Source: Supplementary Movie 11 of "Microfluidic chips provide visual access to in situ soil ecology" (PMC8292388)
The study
The authors connect transparent silicone (PDMS) and glass chips, about 7 µm high inside, to natural soil and watch what enters the artificial pores. Fungi, bacteria and protists are the main groups recorded.

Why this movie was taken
It belongs to a laboratory series (Expt. 2) comparing chips pre-filled with air, water or liquid malt extract medium. About 5 g of lawn soil from Lund, Sweden, was placed at the chip entry and kept moist. The movie is an image sequence of one diamond-shaped widening (140 µm wide) in a channel with 10 µm wide straight parts. Bright field, single panel, no stain or marker; grey levels report no specific molecule. The printed clock runs from 6 h to 34 d; spacing between images is not stated. The length of the black scale bar is not stated.

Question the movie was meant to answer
What appears in a nutrient-filled pore connected to soil, when, and how do the contents change over time?

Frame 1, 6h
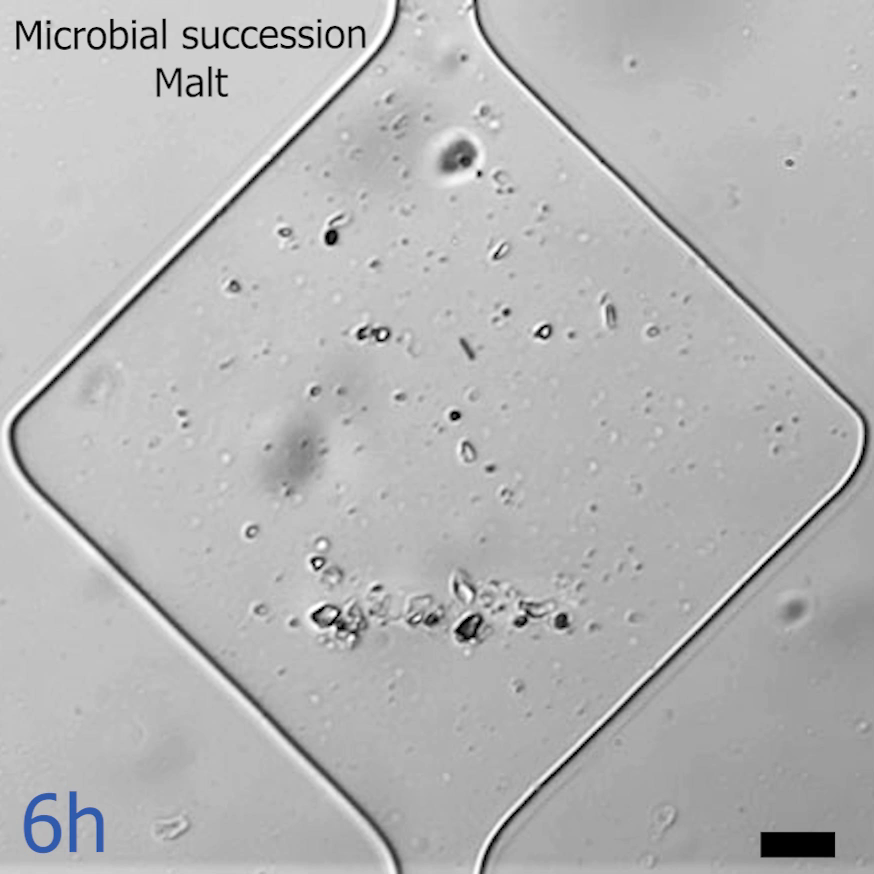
The system is a young soil community meeting a sugar-rich pore. Lawn soil at the chip entry holds bacteria, fungi and protists, many of them starved or dormant, and a liquid-filled channel links it to this chamber, 140 µm wide and about 7 µm high. Malt extract supplies maltose, other sugars and amino acids. In other nutrient-rich settings, fast-growing bacteria and sugar-using fungi respond first; bacteria arrive by swimming, drift or division, hyphae by tip growth, and grazing protists follow their prey. The series asks who arrives here, in what order, and what happens once the easy food has been used.

At 6 h the pore is sparsely occupied and no growth is established: there are no hyphae, no dense bacterial patches and no clearly recognisable protist. Angular, refractile particles, probably mineral grains and organic fragments, lie in a loose band across the lower half. A bar-shaped chip feature of the same extent lies next to this position in the companion water-filled pore, so the grains have probably lodged along the chip's own structure rather than being arranged by organisms. Scattered specks of about a micrometre and a few short rods near the centre could be the first bacteria, but unstained debris looks similar, the water-filled pore holds similar specks at 6 h, and a single image cannot show motility or division. The rounded, dark body near the upper neck could be a spore, a cyst or a soil particle; later growth or movement would help decide.

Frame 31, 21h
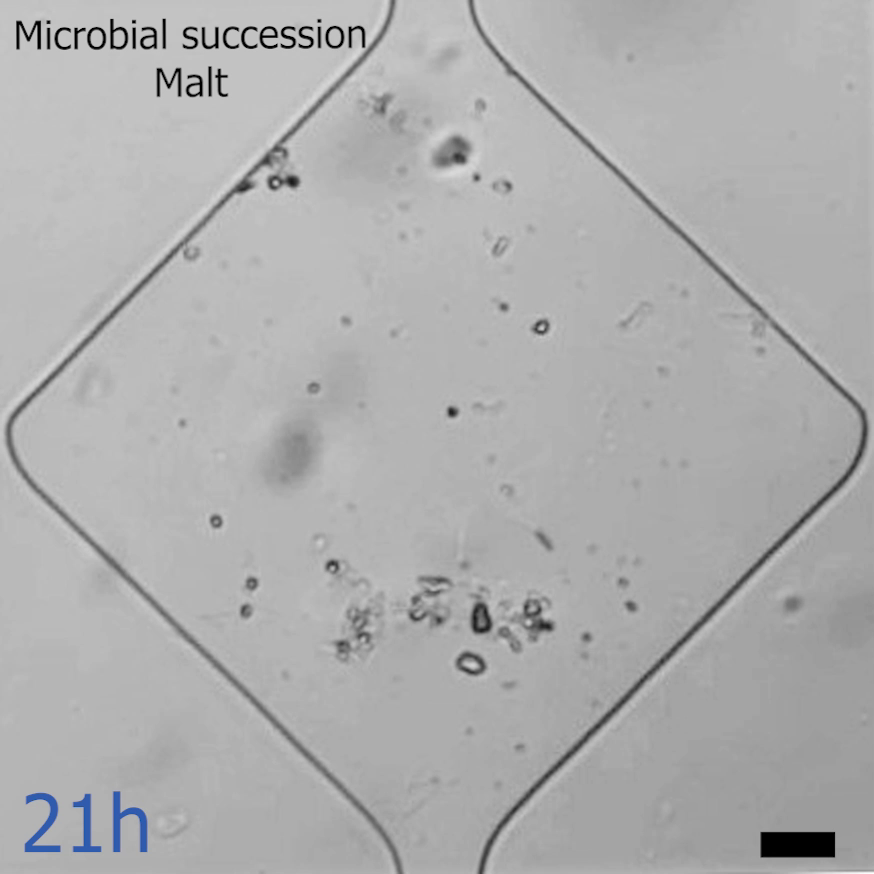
The pore is still in its colonisation lag at 21 h: its contents have been rearranged, but no population has taken over. In rich media, active bacteria can double within hours, so the lack of dense growth suggests that few cells have arrived or that they are still leaving starvation or dormancy. A few slender, pale rods or short chains about 5 µm long, near the centre, by the right wall and toward the lower neck, are candidate early bacteria, though division is not shown.

Some grains have shifted within the debris band and others have gathered against the upper left wall, while several nearby particles stayed put. Liquid flow moving only loose particles could explain this, as could a passing protist, but no grazer is visible. The apparent loss of fine specks is unreliable because focus and contrast changed. The dark body near the upper neck has sent out no germ tube, so a spore that germinated early is unlikely; a dormant spore, cyst or soil particle remains possible.

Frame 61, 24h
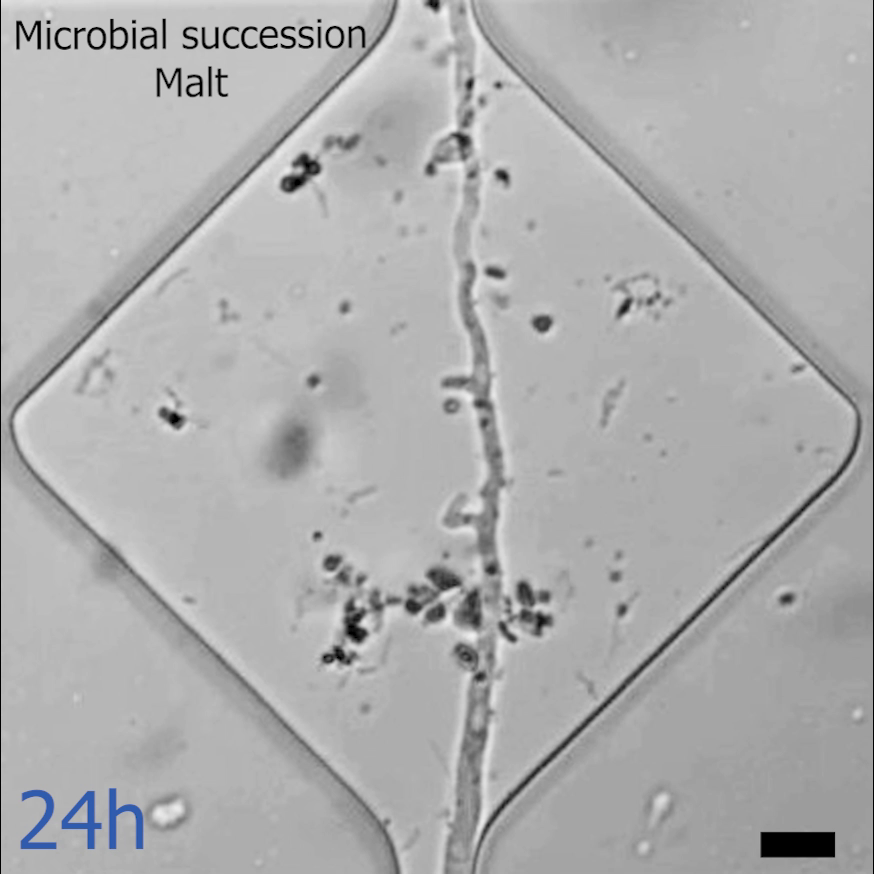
A filamentous microbe, most likely a fungus, has ended the lag by sending a hypha across the pore between 21 h and 24 h. It now runs from neck to neck, so its tip extended at least about 140 µm in this pore, or roughly 45 µm/h; the true rate may be higher, and since no tip was caught, the direction is unknown. In other hyphae, turgor and vesicles delivering wall material drive such growth, with cytoplasm supplied from behind. A mycelium already feeding in the soil could therefore have paid for this advance before taking up malt sugars here.

Two short stubs midway along the hypha may be young branches, which would turn a transit route into a feeding site. The dark body near the upper neck is probably not the source, since the hypha passes beside it and continues into both necks.

Loose grains have shifted again, perhaps pushed or carried by flow. A few more rods are visible, but changed focus prevents a claim of bacterial growth.

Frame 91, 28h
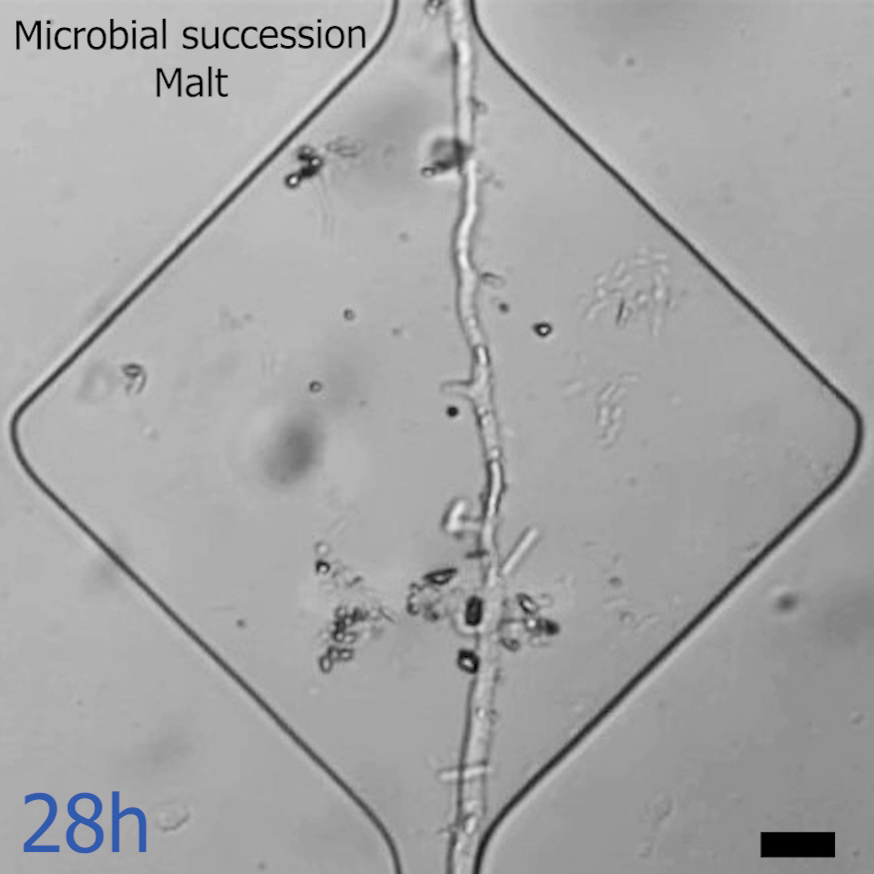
Bacteria now appear to be dividing in place, so the pore is probably gaining a second group of feeders alongside the hypha. To the right of the hypha, two patches that held specks and a few rods at 24 h have become looser groups of many pale rods, each about 3 µm long, at the same sites. Staying put while becoming more numerous fits small microcolonies fed by malt sugars and amino acids better than random drift. Changed focus makes rods easier to see, so I would not derive a doubling time.

Two straight rods about 8 µm long have also appeared, one beside the hypha and one across it near the lower neck. They could be large bacteria or short chains, though a non-living fragment is possible.

The hypha keeps its course, and its two side stubs have barely lengthened in four hours. That weakens my reading of them as actively growing branches; growth may be concentrated at tips beyond this pore. Some loose grains have shifted or left.

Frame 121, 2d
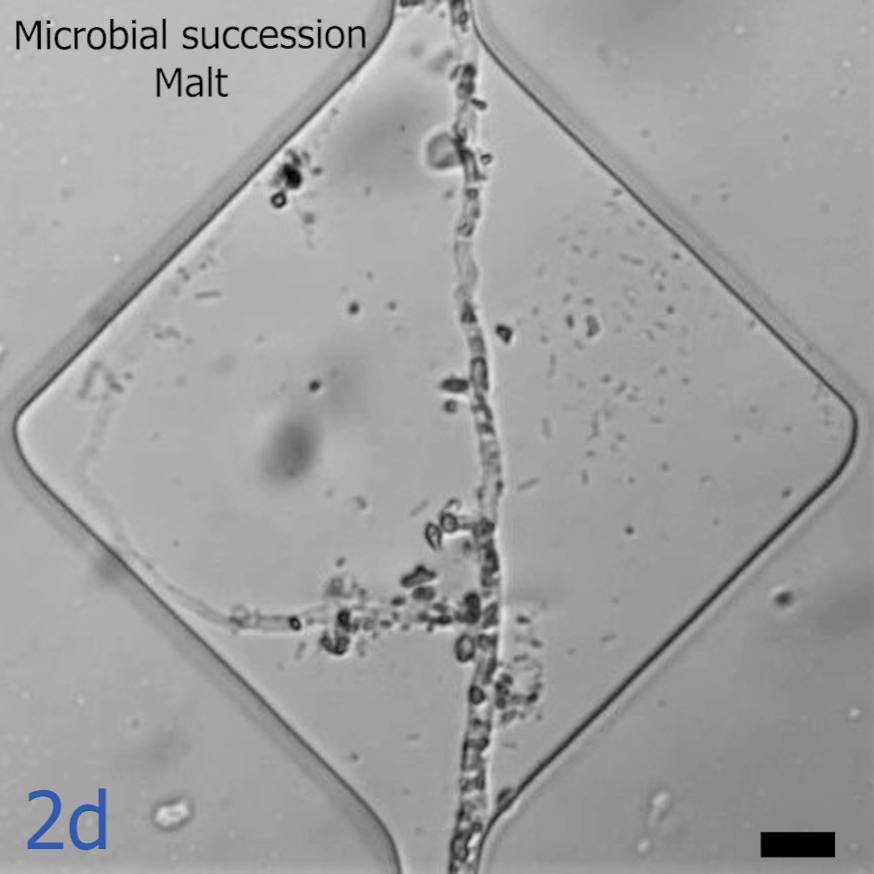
The fungus has turned its transit hypha into a feeding site: since 28 h it has added a side branch, which runs about 40 µm along the grain band to the lower left wall, then follows that wall to the left corner and bends on past it, roughly 90 µm in all. The junction suggests growth outward from the main hypha, though no tip was caught. Averaged over the interval this is at least about 4 µm/h, far slower than the first crossing, but the branch may have started late or stopped early. A tip commonly follows a surface it meets, which fits the bend at the wall. The older stubs remain short, so this branch arose elsewhere.

The main hypha, fairly uniform before, now holds many dark bodies between clear stretches. Cytoplasm has probably broken up around vacuoles and storage droplets as the segment ages or its cytoplasm moves on to younger parts; death is possible but not shown. The focus change exaggerates this contrast, and some of the bodies may be grains or cells stuck outside.

Bacteria on the right are now scattered as separate short rods over a wider area, and there are roughly twice as many recognisable bodies there as at 28 h. The two small microcolonies have therefore probably dispersed by swimming or drift while cells went on dividing or arriving, although changed contrast makes the rise approximate. Both long rods have left their 28 h positions, which argues against firmly attached cells. A ring-like group of small bodies about 10 µm across now sits against the hypha just below the grain band; it could be a protist, clustered cells or gathered debris.

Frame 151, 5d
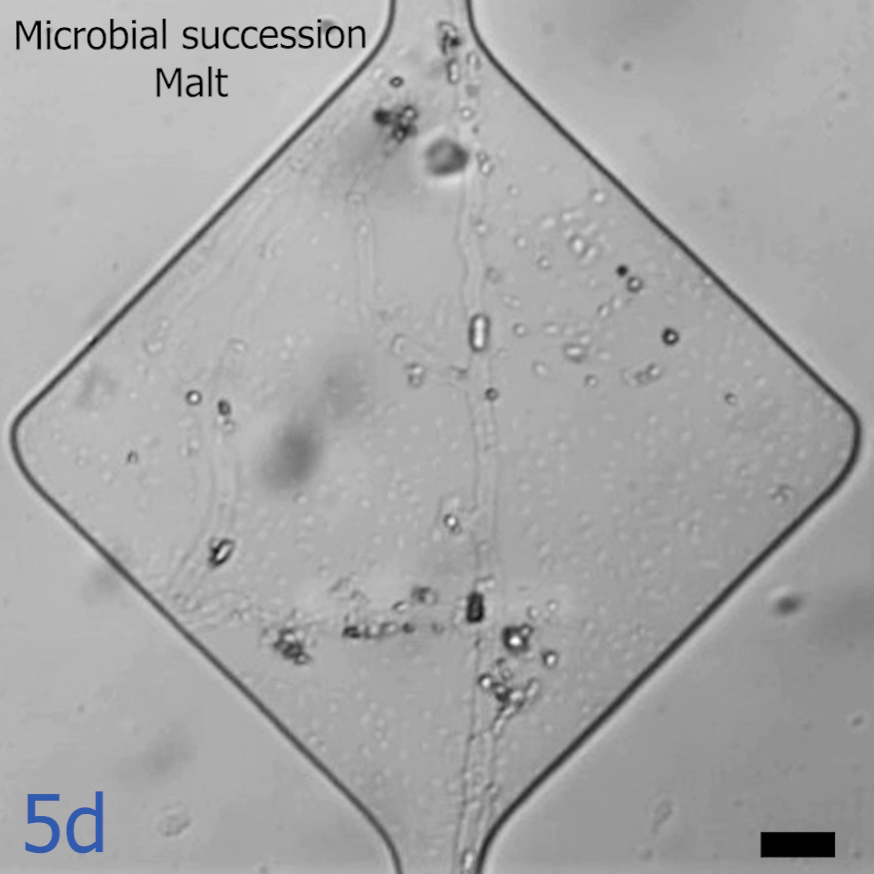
The fungus has probably withdrawn or lost most of its cytoplasm here, leaving empty-looking walls that keep the network's shape. The main hypha, packed with dark bodies at 2 d, is now a pale tube with one refractile body in its upper half. In other fungi, older segments are emptied by vacuolation, by export of cytoplasm to growing tips, or by autolysis; these frames cannot separate them, and changed focus may exaggerate the loss.

Before emptying, the fungus apparently kept branching. Pale tubes now lie across the left half, and one leaves the main hypha near an upper stub and seems to run toward the upper wall. My view that the stubs had stalled therefore probably held only until 2 d.

The scattered rods on the right are no longer recognisable. Rounder bodies occupy that area, and fine pale specks fill much of the pore. These may be small bacteria, perhaps feeding on malt residues or hyphal leakage, but spores or debris remain possible. No grazer is recognisable.

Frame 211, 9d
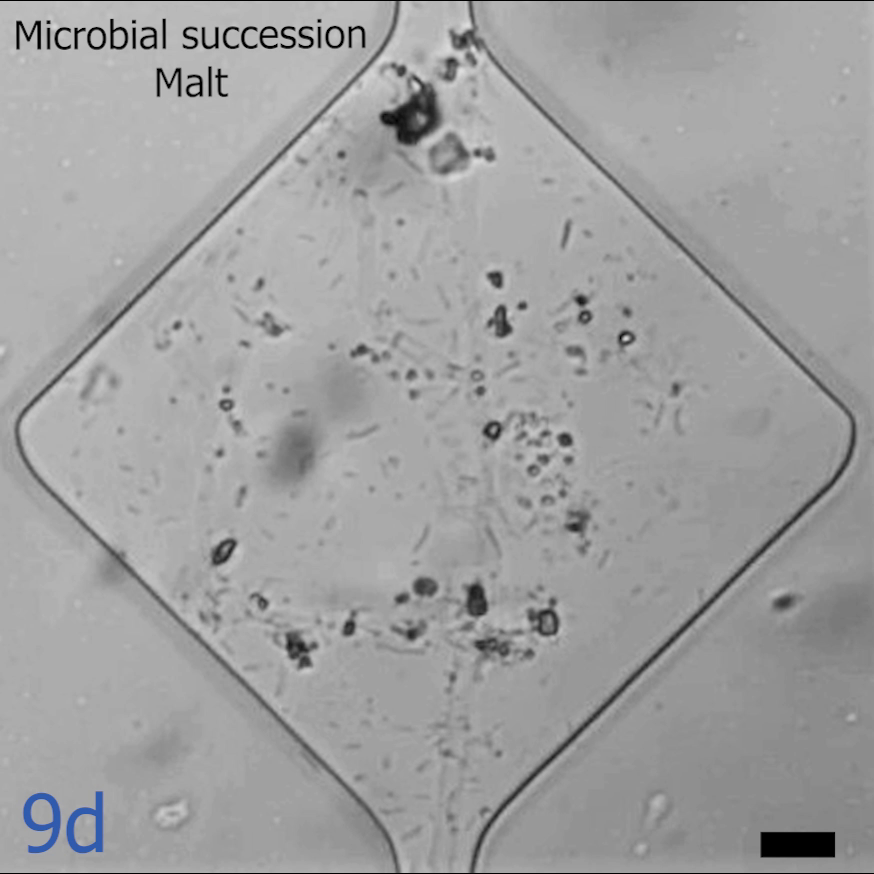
Protists have probably joined the food web, and rod-shaped bacteria have since become common. By 8 d the pale specks of 5 d were hardly visible, and two granular bodies, roughly 15-25 µm long, lay on either side of the main hypha, with a small spindle-shaped body above the lower neck. These look like flattened amoebae or other grazers, although clumped bacteria or debris could look similar. Grazing might explain the lost specks, but so might focus. A beaded or tightly coiled filament about 25 µm long also lay beside the hypha at 8 d, perhaps a spiral bacterium or a chain of spores.

By 9 d both granular bodies and the coiled filament had gone from those places, which suits mobile cells or a chain that broke up. A rounded group of small spheres now lies just right of the hypha, perhaps a protist with food vacuoles, perhaps spores or clustered cells. Rods about 3-5 µm long are scattered throughout, several times more than a day earlier in similar focus, so they divided here, swam in, or both, perhaps feeding on malt residues or hyphal remains.

The hyphal walls are faint and the refractile body has gone, supporting emptying. A very dark, jagged body about 10 µm long has appeared beside the older particle near the upper neck, present by 8 d and unchanged in place at 9 d. It sits where a small cluster of grains with one dark, round member lay at 5 d, so it may be a mineral forming on that cluster or a soil grain carried in. The older body is angular and ungerminated, so it is probably a soil particle.

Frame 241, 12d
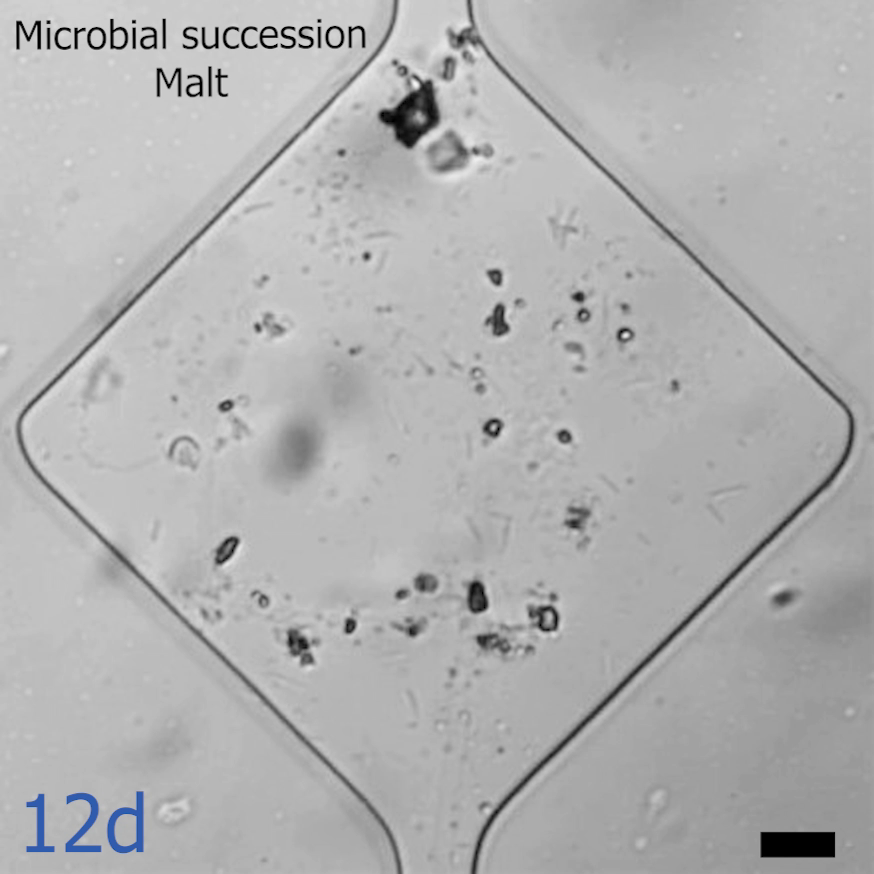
The bacterial population in this pore has probably fallen since 9 d, and grazing is a reasonable explanation. The rods that were scattered throughout are now sparse, while most mineral grains have kept their places, so a flush strong enough to clear the pore is unlikely. A pale, rounded cell about 5 µm across has appeared in the left half, with a fine curved thread some 15 µm long running from its side toward the left corner. It is probably a flagellate, a typical bacterium-eater in soil water films, but feeding is not shown, and starvation, emigration or focus could also reduce the visible rods.

Some bacteria persist: small cells lie below the upper-left wall, and a star-shaped cluster of rods, perhaps attached end to end, sits near the upper right wall.

Most of the sphere group beside the hypha has gone, but one dark sphere stayed in place, so at least that one was probably not a food vacuole. The empty hyphal walls are barely traceable, through decay or changed focus.

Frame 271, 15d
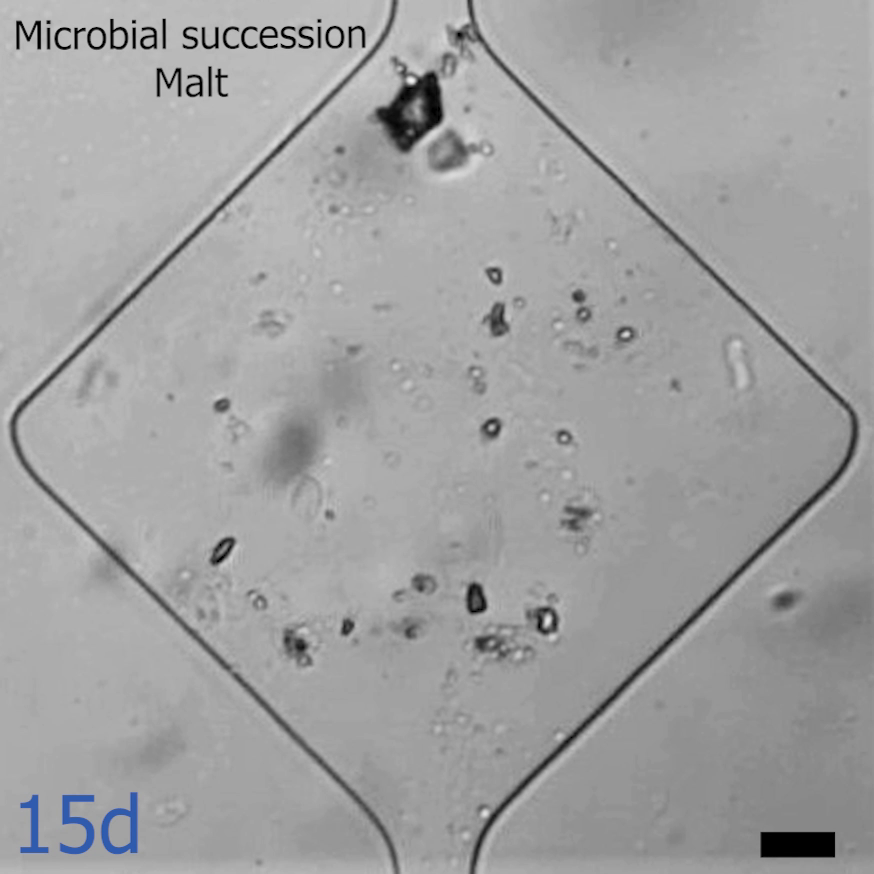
The clearest change since 12 d is mineral rather than microbial: the dark angular body beside the older particle near the upper neck has become larger and more sharply faceted. Its outline covers roughly 30% more area, while most neighbouring grains keep both their size and their places to within about half a micrometre. A crystal growing in place fits this well, and grains sticking to it fit less well. Microbes could drive it by releasing phosphate, ammonium or oxalate as they use malt and dead hyphae; bacteria elsewhere precipitate struvite when phosphate and magnesium are plentiful (PMC4025044). The mineral is not identified here, and formation without microbes is possible.

Bacteria remain sparse. The slender rods below the upper-left wall and the V-shaped pair near the right wall are no longer recognisable, and the star-shaped cluster is only a faint trace, but focus has shifted. Pale round spots now scattered through the upper half could be defocused bacteria, spores or small protists, so a further fall is not established. The unmoved grains argue against a strong flush.

The probable flagellate has left its 12 d position, as a motile cell would. A faint oval body, about 5-7 µm long, now lies nearer the centre and could be the same cell or another, but no flagellum is visible. A pale, elongated body about 9 µm long has also appeared near the right corner, possibly a second protist or a large bacterium. Neither is seen feeding, so grazing remains an inference.

Of the old hypha, at most a short, faint stretch above the grain band can be traced, and no new hypha has entered.

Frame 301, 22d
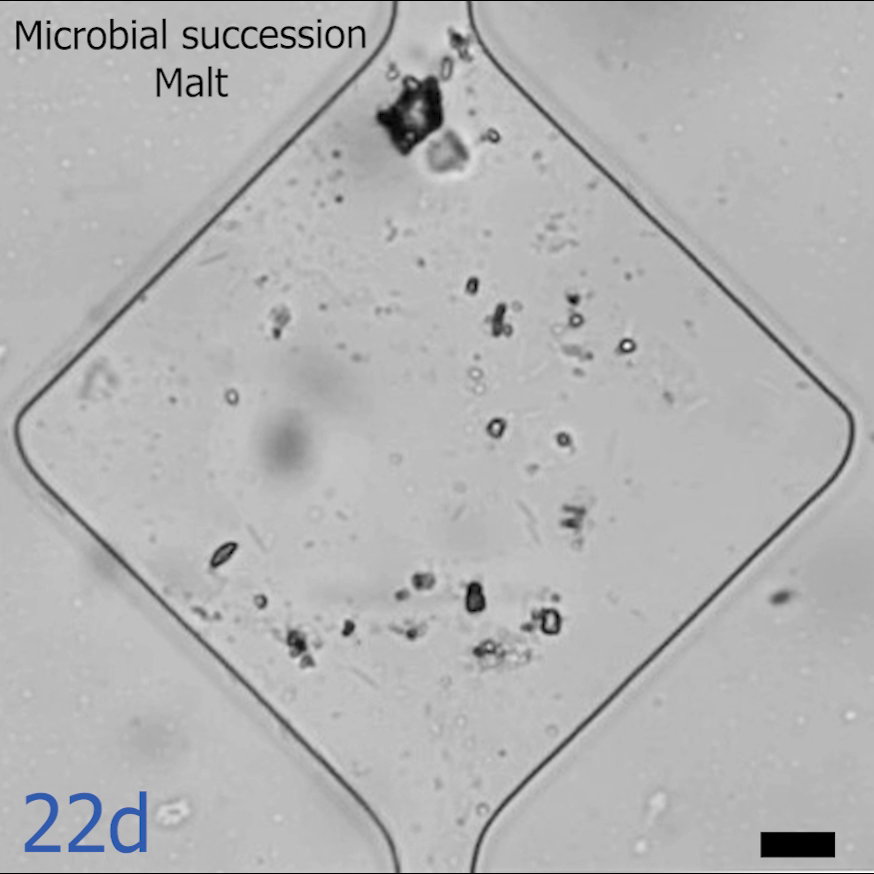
A thin bacterial population persists in a pore whose easy food is probably largely spent. Faint, slender rods about 4-5 µm long now lie singly below the upper-left wall, near the right corner and through the lower half. Right of centre, two lie end to end with a slight bend, as a recently divided pair would, though division is not shown. Such sparse cells could live on malt residues, hyphal remains or each other's lysis products. Recognisable rods are about as few as at 12 d and far fewer than at 9 d, so there is no sign of a second bloom; changes in focus since 15 d make a finer comparison unreliable.

Both possible protists, the oval body near the centre and the elongated one near the right corner, have left those sites, and no grazer is recognisable now. Lower grazing could let rods persist, but a week-long gap could hide many visits.

Most grains have moved little or not at all, so no strong flush is evident. The dark angular body near the upper neck has kept its shape and gained little if any area, as a crystal would once dissolved material ran short. No stretch of the old hypha is now traceable, and no new hypha has entered.

